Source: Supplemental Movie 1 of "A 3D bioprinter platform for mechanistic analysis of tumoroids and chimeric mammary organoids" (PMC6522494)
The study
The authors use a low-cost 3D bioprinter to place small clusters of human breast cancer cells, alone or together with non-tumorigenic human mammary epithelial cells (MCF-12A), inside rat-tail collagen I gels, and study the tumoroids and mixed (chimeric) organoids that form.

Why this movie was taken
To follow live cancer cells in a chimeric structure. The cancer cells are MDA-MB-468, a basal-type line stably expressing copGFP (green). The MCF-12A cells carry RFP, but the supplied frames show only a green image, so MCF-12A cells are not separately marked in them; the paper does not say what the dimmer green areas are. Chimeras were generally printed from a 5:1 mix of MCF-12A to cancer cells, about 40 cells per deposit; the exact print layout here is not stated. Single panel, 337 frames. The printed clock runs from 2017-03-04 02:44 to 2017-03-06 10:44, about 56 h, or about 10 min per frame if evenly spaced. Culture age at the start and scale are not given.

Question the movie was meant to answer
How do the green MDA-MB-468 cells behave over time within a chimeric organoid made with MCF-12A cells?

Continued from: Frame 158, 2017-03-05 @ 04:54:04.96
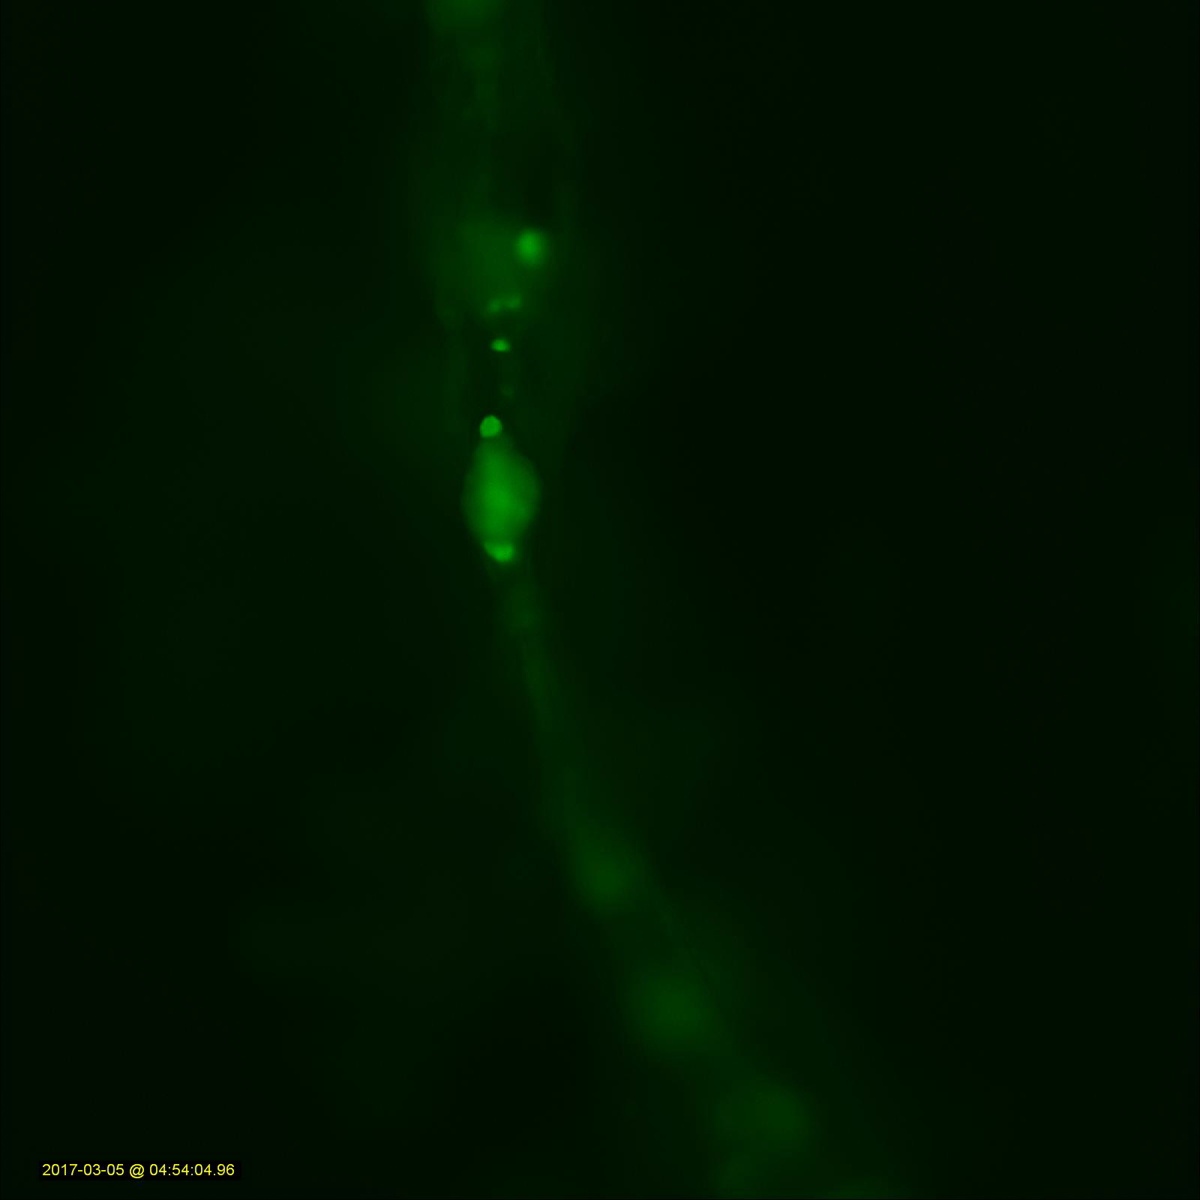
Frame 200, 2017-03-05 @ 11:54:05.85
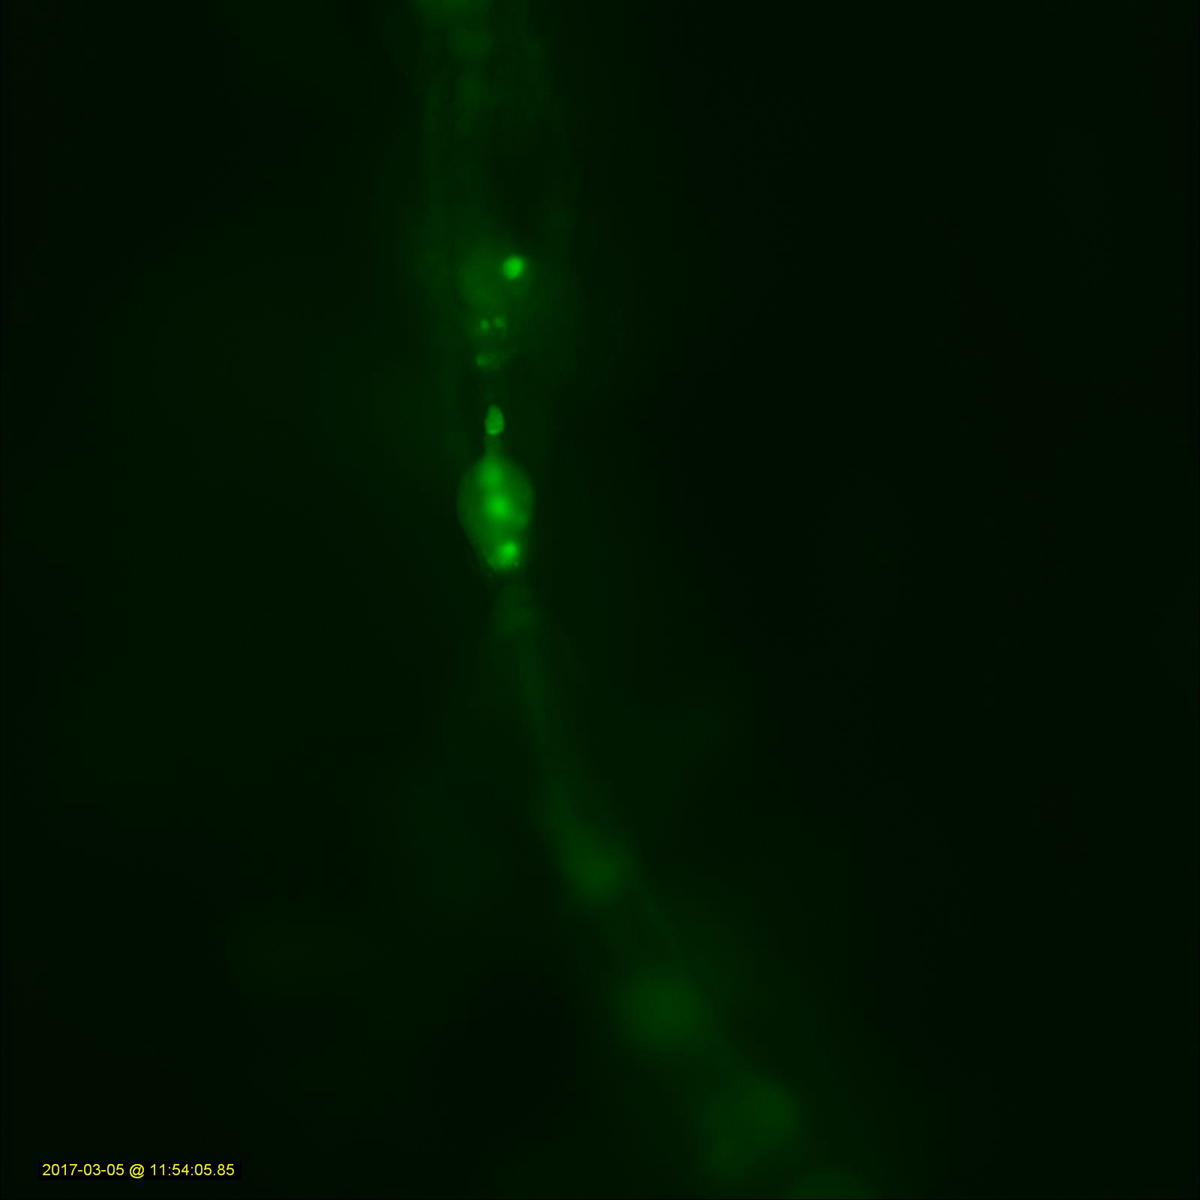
The returned body presses into the tip of the probable MDA-MB-468 cluster and then moves out again. Over the first three hours it narrows, elongates and settles against the tip, so the contact noted earlier was more than a brief touch. A constriction marks its boundary through nearly all of this, becoming faint only around 07:54 to 08:24, and by 08:34 it again stands out as a bullet-shaped body. It is therefore probably the same body throughout rather than one absorbed and replaced. From about 09:34 it moves outward on a thin, copGFP-positive neck. The taper and neck suggest a motile cell still tethered by adhesion, probably crawling along the cord, though a protrusion of the cluster is possible.

Inside the cluster, copGFP resolves into distinct bright spots along its axis, and the cap at the far end becomes a rounder spot; cell rounding or a focus change could explain both. The faint remnant in the gap fades before the body reaches it, perhaps by clearance. The flank body and tiny bodies shift modestly toward the cluster, consistent with cord contraction. No division is resolved.

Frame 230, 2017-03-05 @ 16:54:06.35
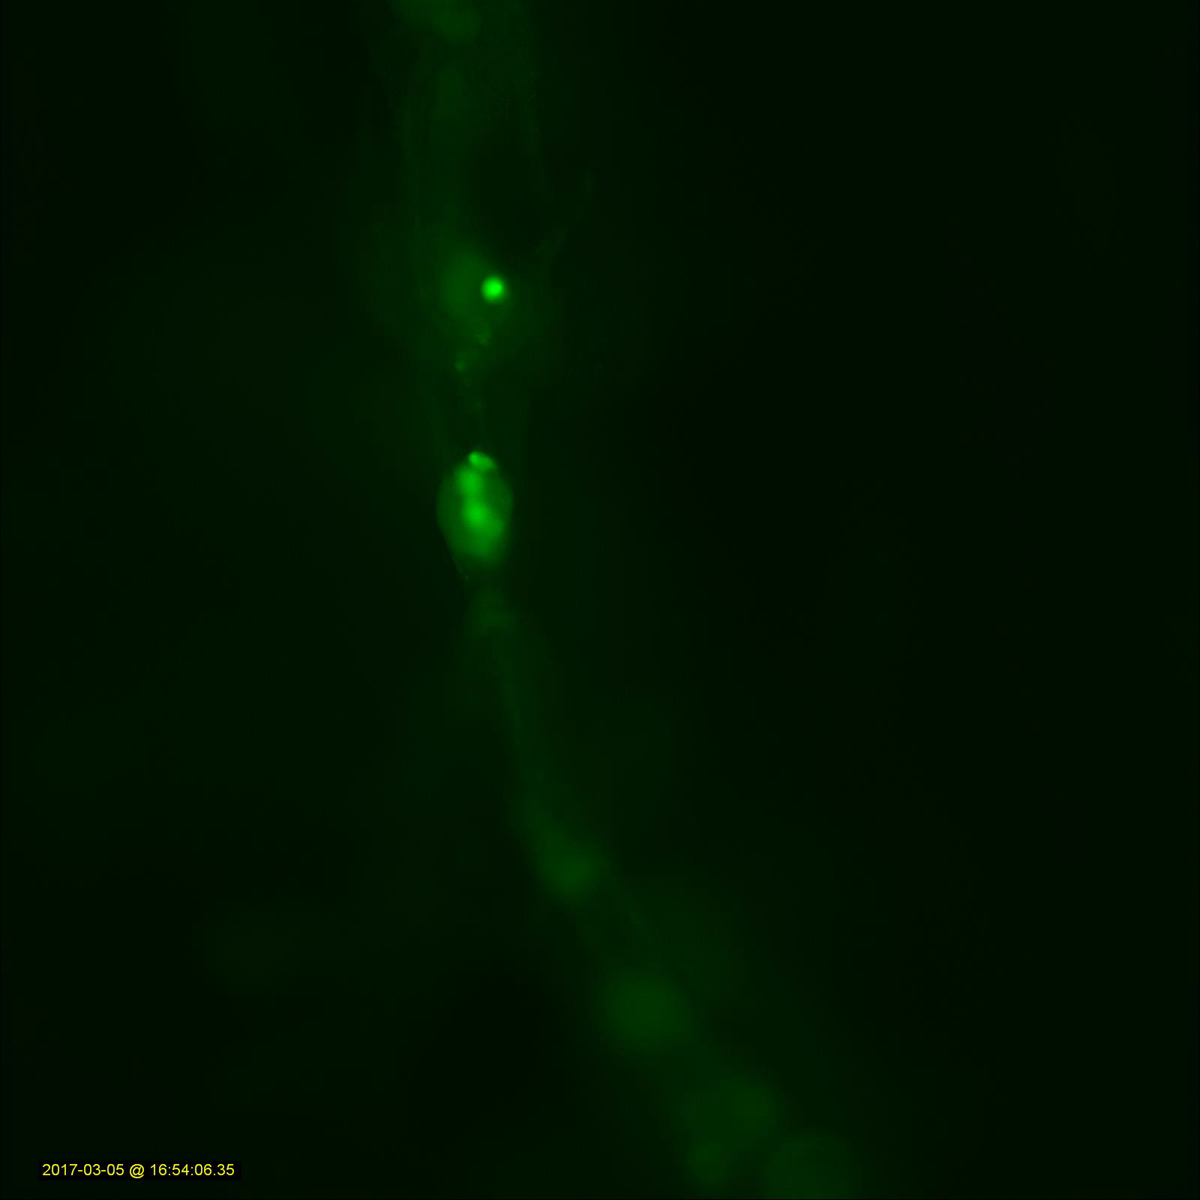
The cell at the cluster's far end breaks up. Its round bright spot fragments between 11:54 and 12:14, and a fringe of granules appears around that end while the cluster's central spot keeps its brightness and focus. Only a dim lobe is left, which fades into a smooth taper as the granules go. Breakup this fast, with a neighbour unchanged, makes death and fragmentation of a probable MDA-MB-468 cell the best reading, although no death marker confirms it.

At the opposite tip, the cluster draws its tethered body back in, so the outward trip noted earlier was an excursion rather than an escape. Over about three hours the body shortens its distance to the tip along the thin neck, briefly looking beaded, then rounds against the tip and flattens into an oblique cap. Elastic recoil would be much faster, so this pace suggests active crawling or actomyosin shortening while adhesion holds the tether; a retracting cluster protrusion fits equally well.

One of the tiny bodies leaves its row, moves to the cord's flank, rounds up and brightens, then blurs at 15:24 and is gone by 15:34, while the others dim. Rupture or a quick move out of focus could explain the loss; clearance by an unlabelled MCF-12A cell is possible. The flank body persists, rounder and brighter. No division is resolved.

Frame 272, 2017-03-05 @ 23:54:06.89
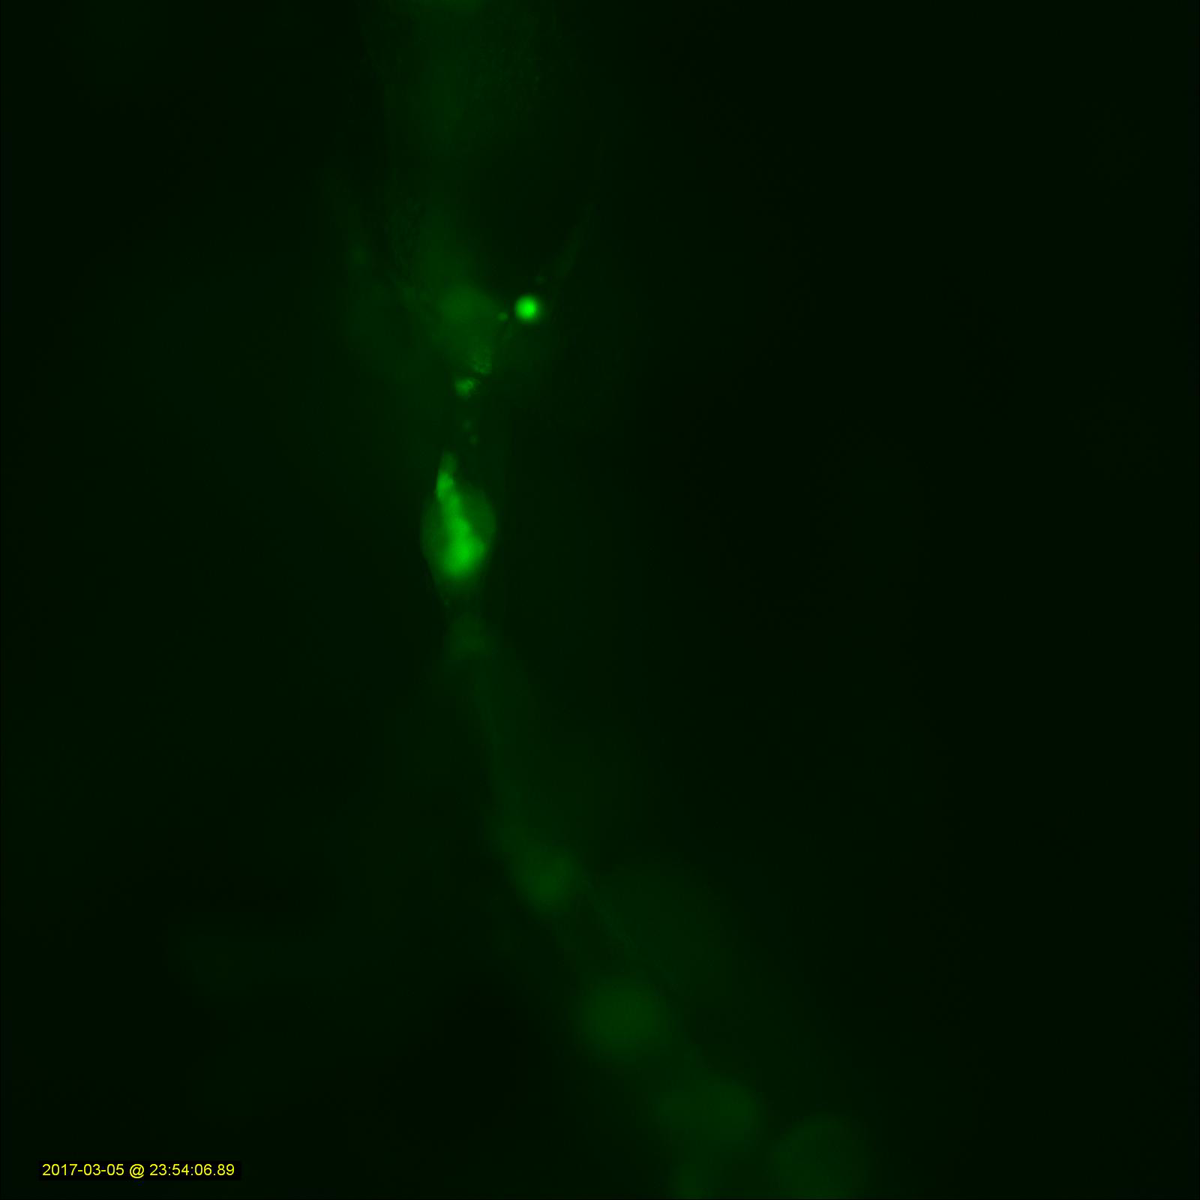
The probable MDA-MB-468 cluster takes the cap back in, then extends from the same tip again. Over about an hour and a half the cap spreads onto the shoulder and blends in. A dim point shows on the other side of the tip by about 19:14; brighter material moves up into it, and it becomes a slender, still attached projection by about 23:24. Repeated extension from one end suggests a persistently motile cell or protrusion using that path, perhaps along collagen or unlabelled cells. The bright spots within draw apart, the farther one rounding up by about 19:00, then join as an oblique strand across a dimmer, smooth-edged ovoid. Elongated, copGFP-rich cells may lie over or within dimmer neighbours, since expression can vary.

The flank body moves steadily outward until a dark gap separates it from the broad mass, against the sideways shift of the rest of the tissue. A small bead is left in the gap from about 21:30. The body stays bright and round, which fits extrusion or passive carriage better than elongated crawling; intact copGFP argues against rupture but does not prove viability.

The tiny bodies brighten again and look granular, so their earlier dimming was probably partly a depth change rather than clearance. Two fainter beads appear between them and the tip. No division is resolved.

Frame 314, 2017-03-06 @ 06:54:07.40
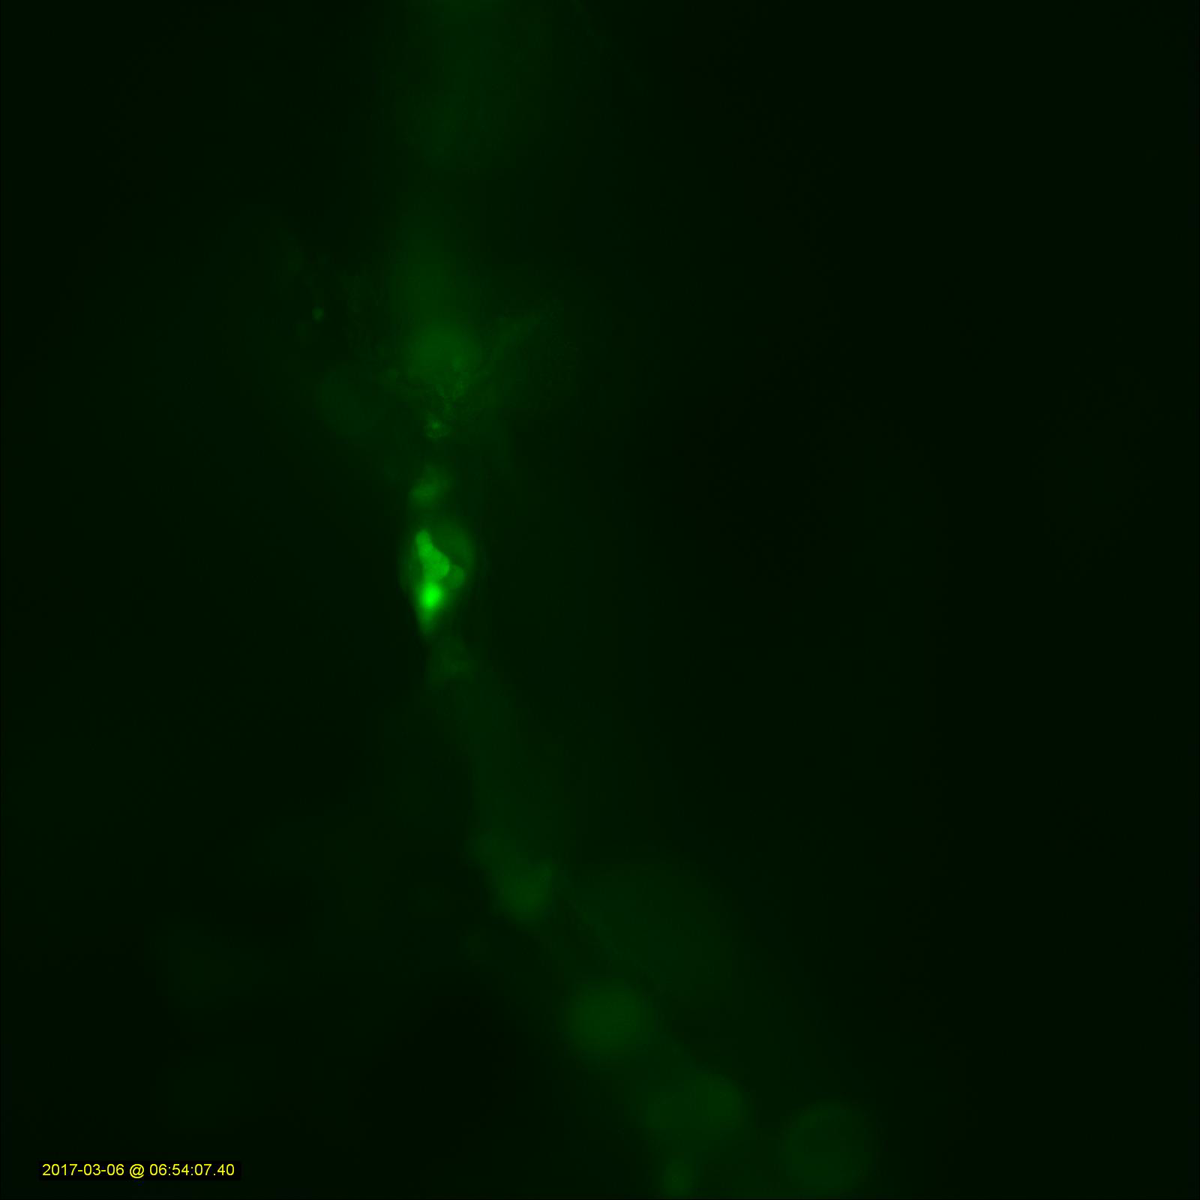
The cord is shortening. Along its axis the broad mass moves almost twice as far as the probable MDA-MB-468 cluster, and the distant dim lobes hardly move, a gradient that drift cannot produce. On the far side of the broad mass, a faint free-ended strand shortens and swings in as the mass advances. Actomyosin tension pulling cells and collagen together is the likely cause, and loss of anchorage on that far side may let the mass be drawn in.

The cluster's latest projection pinches at its base and is a nearly separate body by about 01:30. Unlike earlier excursions, it then stays just beyond a narrow gap, turning angular before dimming into a crescent. It may be a detached cell held by unlabelled neighbours or matrix; the later dimming could reflect a depth change or declining health.

Within the ovoid, the bright strand resolves into rounded lobes, one of them dimmer and on the flank by about 02:34, with a brighter body rounding up at the opposite end by about 03:54 that later tapers outward. Cell rounding and rearrangement fit, but division is not resolved.

The flank body drifts back toward the broad mass, still bright and round at 04:14, and is gone one frame later at 04:24, while the granules and strands beside it keep their focus. Loss this abrupt fits rupture with loss of copGFP, or sudden detachment, far better than slow movement in depth.

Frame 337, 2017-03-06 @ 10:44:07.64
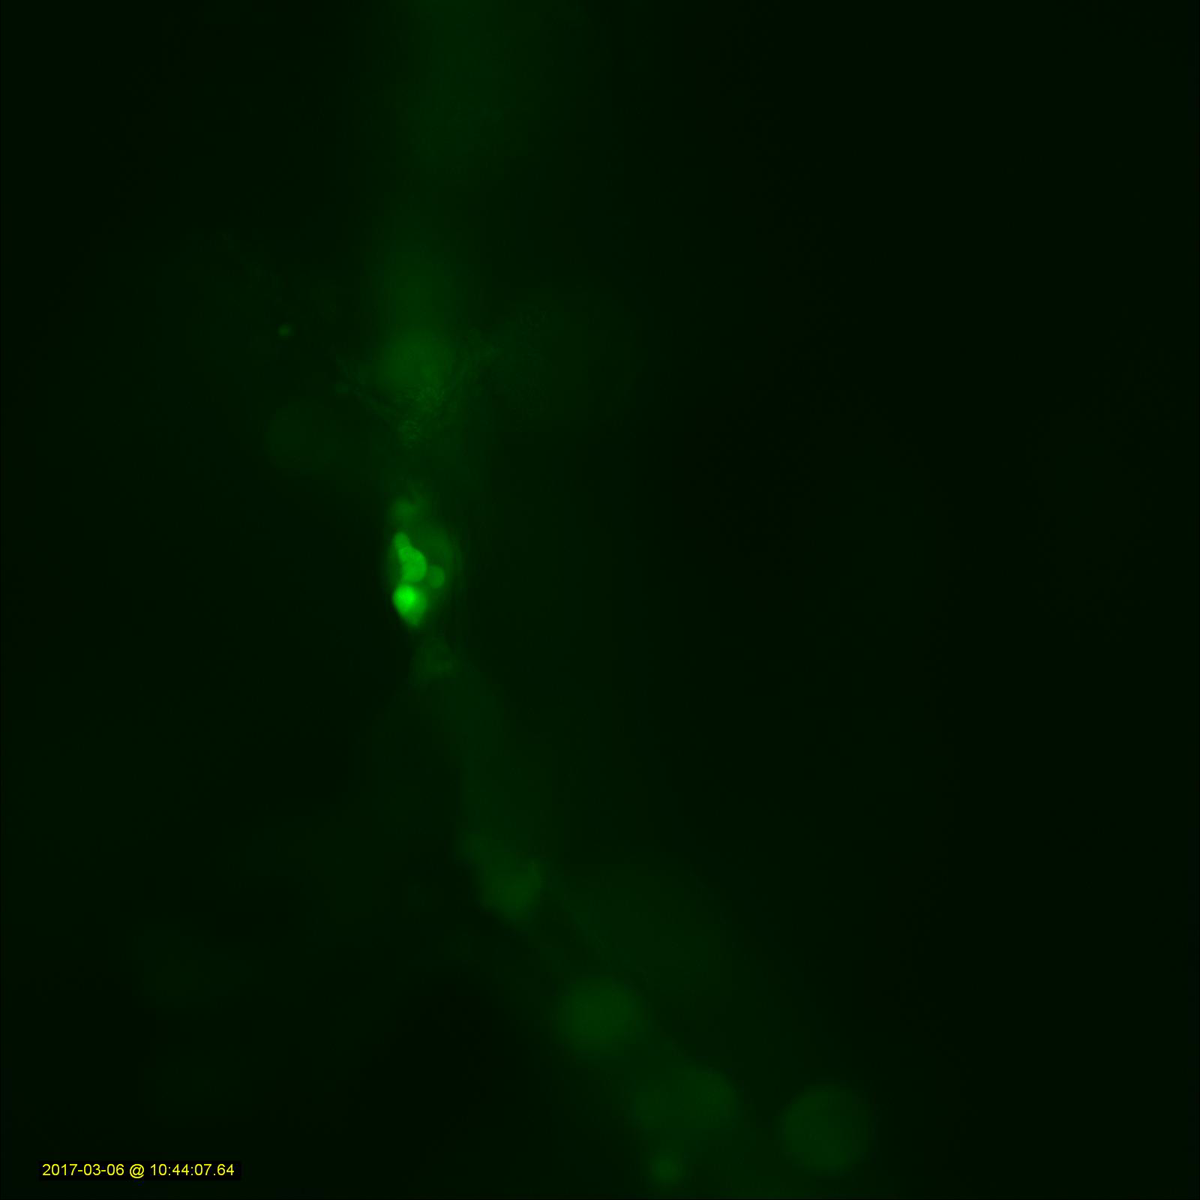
The probable MDA-MB-468 cluster ends the movie with its outlying body drawn back toward the tip, so the separation noted earlier was not a lasting escape. The dim crescent comes closer over these four hours, its gap narrowing without closing, and shrinks to a faint round patch with a dimmer arm. Cord shortening probably contributes, since the broad mass also nears the cluster and again shifts more than the distant lobes; active crawling is not required.

Inside the ovoid, the rounded lobes keep their arrangement, including the dimmer one on the flank. From about 09:44 the brightest body shifts toward the opposite flank and its outward taper shortens, and by 10:04 it is broader and rounder. Retraction and cortical tension could round it, as could entry into mitosis or early stress, but no division follows before filming stops.

The tiny bodies dim to granules, through a depth change or clearance. Beside the broad mass, a faint rounded lobe moves away from the cord. It could be an unlabelled cell or branch spreading into the collagen, but its identity is unknown. Across 56 h, the brightest copGFP cells have remodelled and made repeated excursions, but their cluster has stayed within the cord; sustained invasion by them is not shown.

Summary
The system is a chimeric mammary cord in collagen I. Adhesion probably holds its cells together while actomyosin tension reshapes cells and matrix; neither was labelled here. At the start (03-04 02:44), copGFP-bright bodies, probably MDA-MB-468, form a compact cluster with smaller bodies beyond it. By 15:44 the cluster is smoother and tapered, and two neighbouring bodies have met, swapped order and come to overlap. A small body then leaves the cluster and is back at its tip by 03-05 04:54. It presses into the tip, extends on a neck and returns again that day, while the cell at the cluster's other end fragments between 11:54 and 12:14. By 23:54 a bright strand crosses a dimmer ovoid, and a round bright body stands off the cord's flank; that body vanishes between 03-06 04:14 and 04:24. A further projection pinches off by about 01:30, then partly closes its gap by 10:44. The cord shortens along its length: the spacing between the cluster and the nearest distant lobe falls by roughly a quarter over the movie, and the broad mass closes in late. The cluster remains in the cord as distinct bright lobes.

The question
The movie answers partly. The probable MDA-MB-468 cells remodel continuously, exchange positions locally and make repeated short excursions, yet their cluster persists within the cord for 56 h. The 02:44, 15:44 and final frames show persistence and remodelling; 03-05 04:54 shows a returned body, and 23:54 a renewed projection. Sustained invasion by the bright cells and resolved division are not seen. Several bright bodies disappear within 10 to 30 minutes while neighbours stay in focus, one leaving a fringe of granules. This favours rupture or death over movement in depth, but no death marker confirms it. Because MCF-12A cells are not separately marked and no cancer-only control is shown, the movie cannot tell whether normal neighbours restrain, carry or clear the cancer cells.

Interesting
Excursions repeatedly start and end at one cluster tip. A tether or preferred path could keep motile cells local. I am fairly confident of the returns, less so that whole cells travel. Nuclear and membrane labels with confocal stacks would distinguish cells from protrusions or carried debris; E-cadherin or integrin blockade would test the tether.

The cord shortens unevenly: late on, the broad mass approaches the cluster while distant dim lobes barely shift along the axis, and a faint free-ended strand beyond the mass retracts. Tissue contraction is likely, its source unknown; anchorage may have been lost on that side. Embedded beads, collagen reflectance imaging and blebbistatin would map and test the tension; single-cell-type cords would show which cells generate it.

Bright bodies are lost abruptly, including the flank body that first moved outward and rounded up. Extrusion followed by rupture of a dying cell would fit; I am moderately confident of rupture and less so of extrusion. The bright lobes within a dimmer ovoid could mean uneven copGFP expression, with low confidence because depth also contributes. Two-channel volumetric imaging with caspase and membrane-permeability reporters would test these.

